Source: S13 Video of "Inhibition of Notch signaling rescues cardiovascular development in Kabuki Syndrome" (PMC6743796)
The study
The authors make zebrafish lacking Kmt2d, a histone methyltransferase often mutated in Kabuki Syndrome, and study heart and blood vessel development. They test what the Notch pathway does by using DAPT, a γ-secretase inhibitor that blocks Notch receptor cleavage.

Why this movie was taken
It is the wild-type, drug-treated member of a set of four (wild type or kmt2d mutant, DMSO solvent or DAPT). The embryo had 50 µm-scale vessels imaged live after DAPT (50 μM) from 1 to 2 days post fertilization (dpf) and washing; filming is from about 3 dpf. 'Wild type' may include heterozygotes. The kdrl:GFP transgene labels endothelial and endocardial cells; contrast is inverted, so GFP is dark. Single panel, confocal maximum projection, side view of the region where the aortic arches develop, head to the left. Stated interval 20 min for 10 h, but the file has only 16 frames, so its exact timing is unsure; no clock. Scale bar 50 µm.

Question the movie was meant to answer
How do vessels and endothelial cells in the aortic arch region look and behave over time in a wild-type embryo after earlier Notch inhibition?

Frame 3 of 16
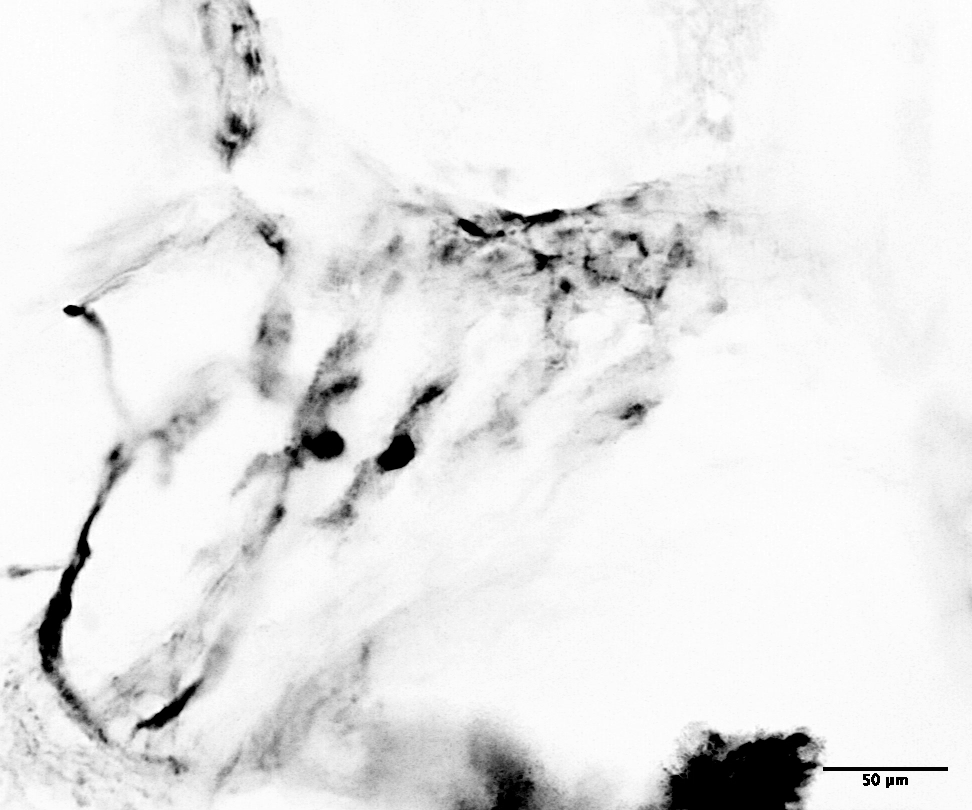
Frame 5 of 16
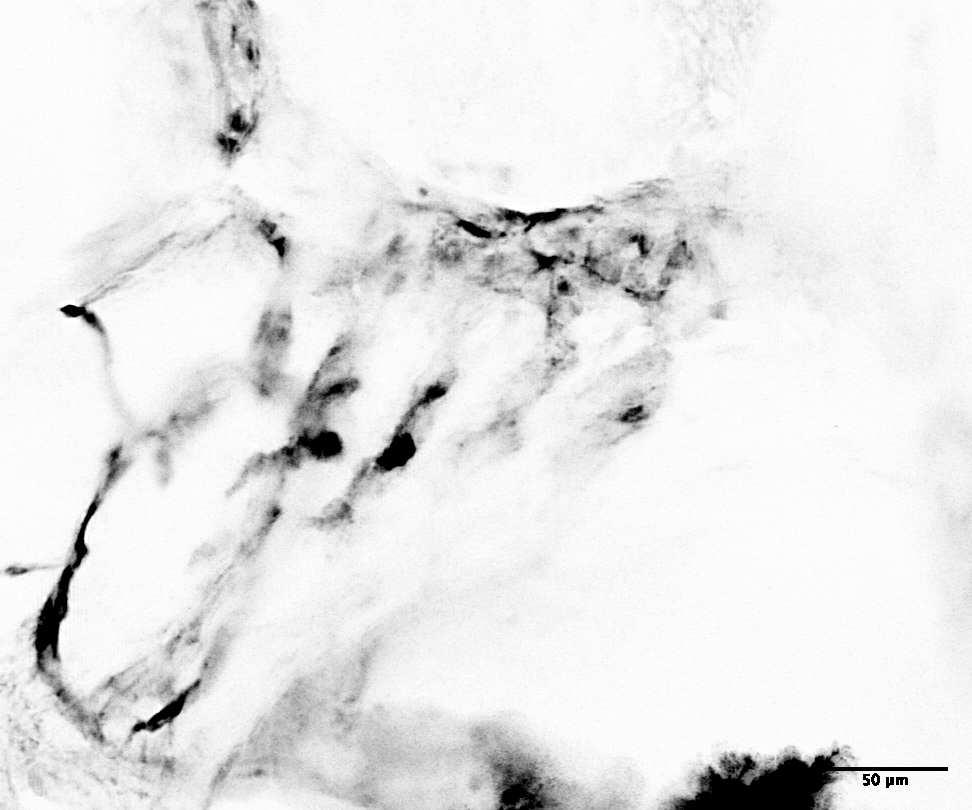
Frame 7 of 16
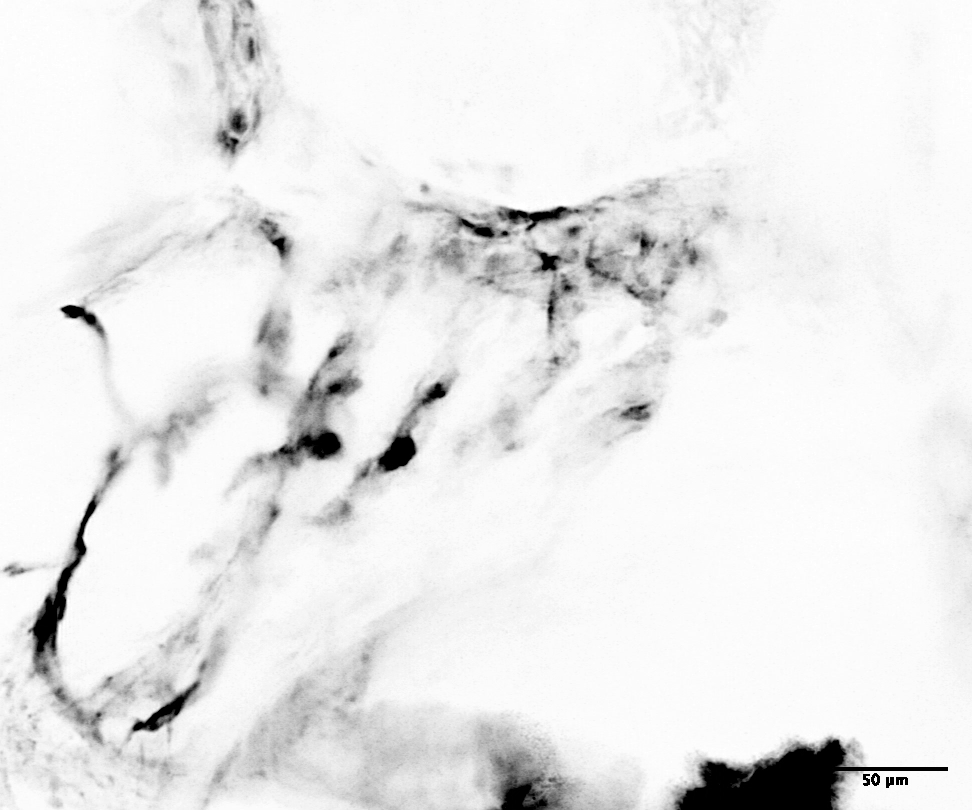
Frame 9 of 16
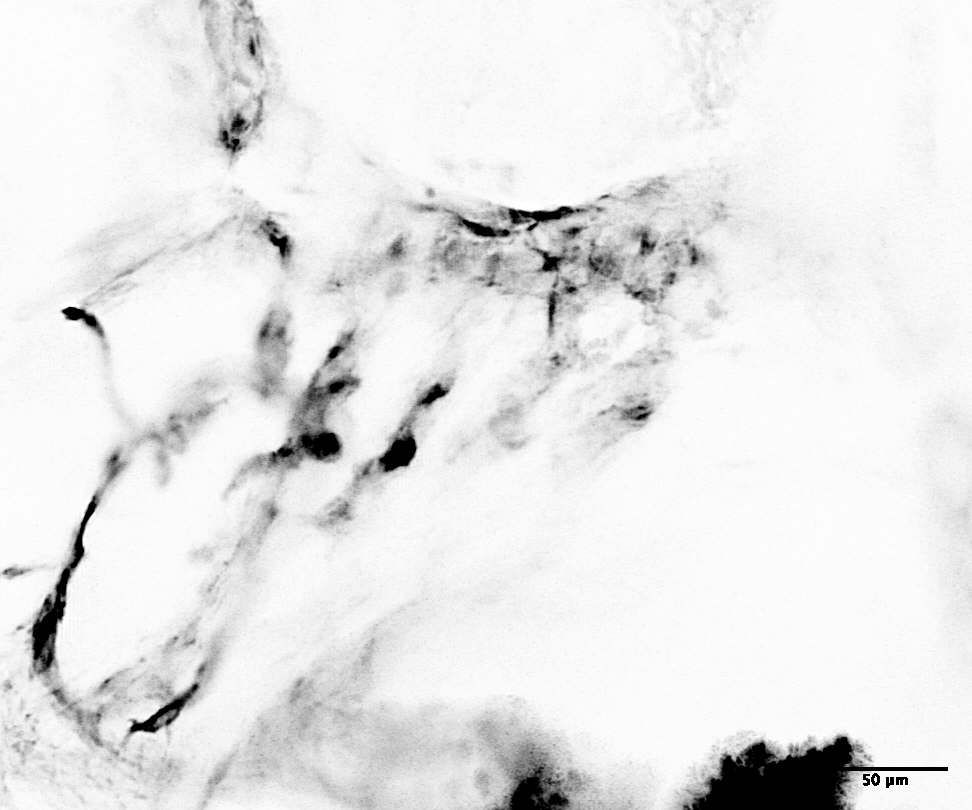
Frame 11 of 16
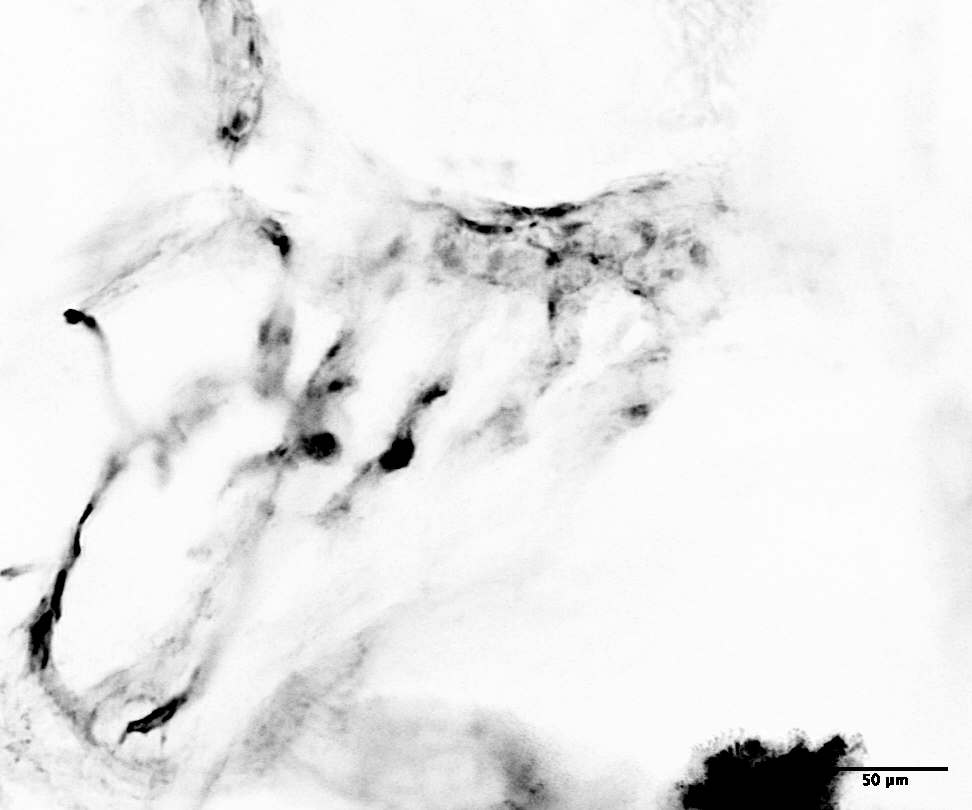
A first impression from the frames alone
A solid-looking swelling resolves into a dense core beside a thin arc, like an eccentric bulge or vessel loop. In the frames the rostral swelling is uniformly dense early. From about frame 9 its label becomes uneven, and by frames 13-16 a compact core sits beside a pale fringe and a thin curved line running up the caudal side to the upper strand. The caudal swelling loses far less label, so uniform bleaching is not the whole cause. Inference: a blind-ended arch sprout or bulge may be opening a lumen on one side, with most cell bodies left in the core, or a short loop may be forming or becoming visible as the bright core fades. After early Notch loss, this could be a local abnormality of arch lumen formation rather than a cell preparing to divide.

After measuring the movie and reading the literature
Fading arch swelling, possible faint arc beside it
In one drug-treated fish embryo a bright knot on a stunted gill-arch vessel seems to break into a core and a fringe, mainly because an overexposed display fades enough to show unevenness already possible inside it, while a very faint arc beside it may brighten but does not pass a test against background.

This movie shows stunted branchial arch vessels in one wild-type embryo at about 3-3.5 dpf after earlier Notch inhibition. Two strands carry dense GFP knots. The first reader saw the rostral knot turn from solid into a core with a fringe and a thin caudal arc, and suggested lumen or loop formation. What decides between these, depth, continuity and flow, cannot be tested in this file.

The change in the knot (1 of 1) is in the pixels: saturated pixels fall from 757 to 216 and a compact core stands out from about frame 12. But the early knot is clipped at the display ceiling and would look uniform whatever lay inside. The specimen also fades; unsaturated neighbours end at 0.65-0.77. Multiplying the last frame by 1.5-1.7 and clipping it rebuilds the early blob in area and closely in shape (Dice 0.89-0.91, against 0.94-0.95 between early frames). The dim part fades no faster than its neighbours, 0.90 against 0.82-0.85 over the late frames, so there is no selective hollowing. Against this reading, the match is not perfect, fading varies between patches, and the caudal knot seems to fade less, although its clipping hides the true loss. A similar unevenness emerges in a clipped bulb in 1 of 5 other movies, the DAPT-treated mutant. The paper prints the core and fringe in Fig 9F without comment.

The arc is visible by eye in frames 11-14 and its signal roughly doubles while the vessels fade. It did not pass a fair test: 7-8% of equally faint patches rise as much in some window, and 8-10% by the last frames. Its line shape is no stronger than other haze, it dips and jumps with image sharpness at frames 8-9, and it weakens after frame 13. None of 5 other movies shows it. The enclosed space never clears.

If it is a real process, there is an ordinary candidate. In normal larvae of this age a tip cell leaves the branchial artery posteriorly and bends into the first gill-filament loop (PMC12517346), and the DMSO control has such caudal loops. Against that, wild-type DAPT embryos have few arch vessels at 5 dpf.

Verdict: the observation is partly confirmed; the core-and-fringe transition is mainly clipping plus fading, and the arc is undecided and near the noise. Abnormal lumen formation is not supported. Cause of the fading and any role of Notch are untested. The original unclipped stack and counts in DAPT siblings would settle it.

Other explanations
Lumen opening on one side of the knot (reader's idea): for, a paler space beside an arc; against, the space never clears, the arc does not move outward as an inflating wall would (x 346-348 in f6-8, 341-349 in f13, 334-349 in f16) and the dim part shows no selective loss. About 8%; no flow or membrane marker, so untested directly.
Short gill-filament loop: for, age, caudal side, loops in S11; against, no tip cell seen, not tubular, weakens after f13, arc fails the null, and wild-type DAPT embryos at 5 dpf have few arch vessels (Fig 7B, S7B Fig). About 20%.
Focus or tilt drift revealing a deeper strand: for, local drift of 4-5 px and sharpness steps (31 to 20 at f5-6, 35 at f9), with arc signal also dipping at f8 and jumping at f9; 2.88 um z steps, 10x dry lens; against, it is also raised in soft frames 12-13. About 40%.
Cell death or shedding: no fragments seen, loss within neighbours' range. Below 8%.
Pre-division rounding: no split in 16 frames. Below 5%.
Kugel-like cyst: reported only on cerebral vessels and without cytoplasm. Below 5%.

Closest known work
PMC12517346 (opened): from 3 dpf a tip cell leaves the branchial artery, migrates posteriorly and bends into a small loop, the first medial gill filament. Same: age, region, caudal side. Differs: untreated larvae, clear loop isolated in depth; here a faint unproven arc after DAPT. What would be left as new, only if the arc were real: a filament loop starting on a stunted arch after early Notch inhibition.
PMC6743796 (source, opened): disrupted arches in wild-type DAPT embryos, not this local event.
PMC10110397 (opened by keyword): kugeln, confined to brain vessels; does not fit.
PMC9575135 (search abstract only): Dll4-Notch in mouse pharyngeal arterial endothelium maturation; no such imaging.

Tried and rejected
'Caudal swelling loses less, so not bleaching': rejected as a test, because it stays clipped. My own earlier claims that the arc is real and that the ventral part fades faster: withdrawn after the fairer null and late-frame fade test. Ridge detection: not above other haze. Lumen: no clearing. Arc in S5, S9, S11, S12, S14: none seen. Seven searches: no description of this event.

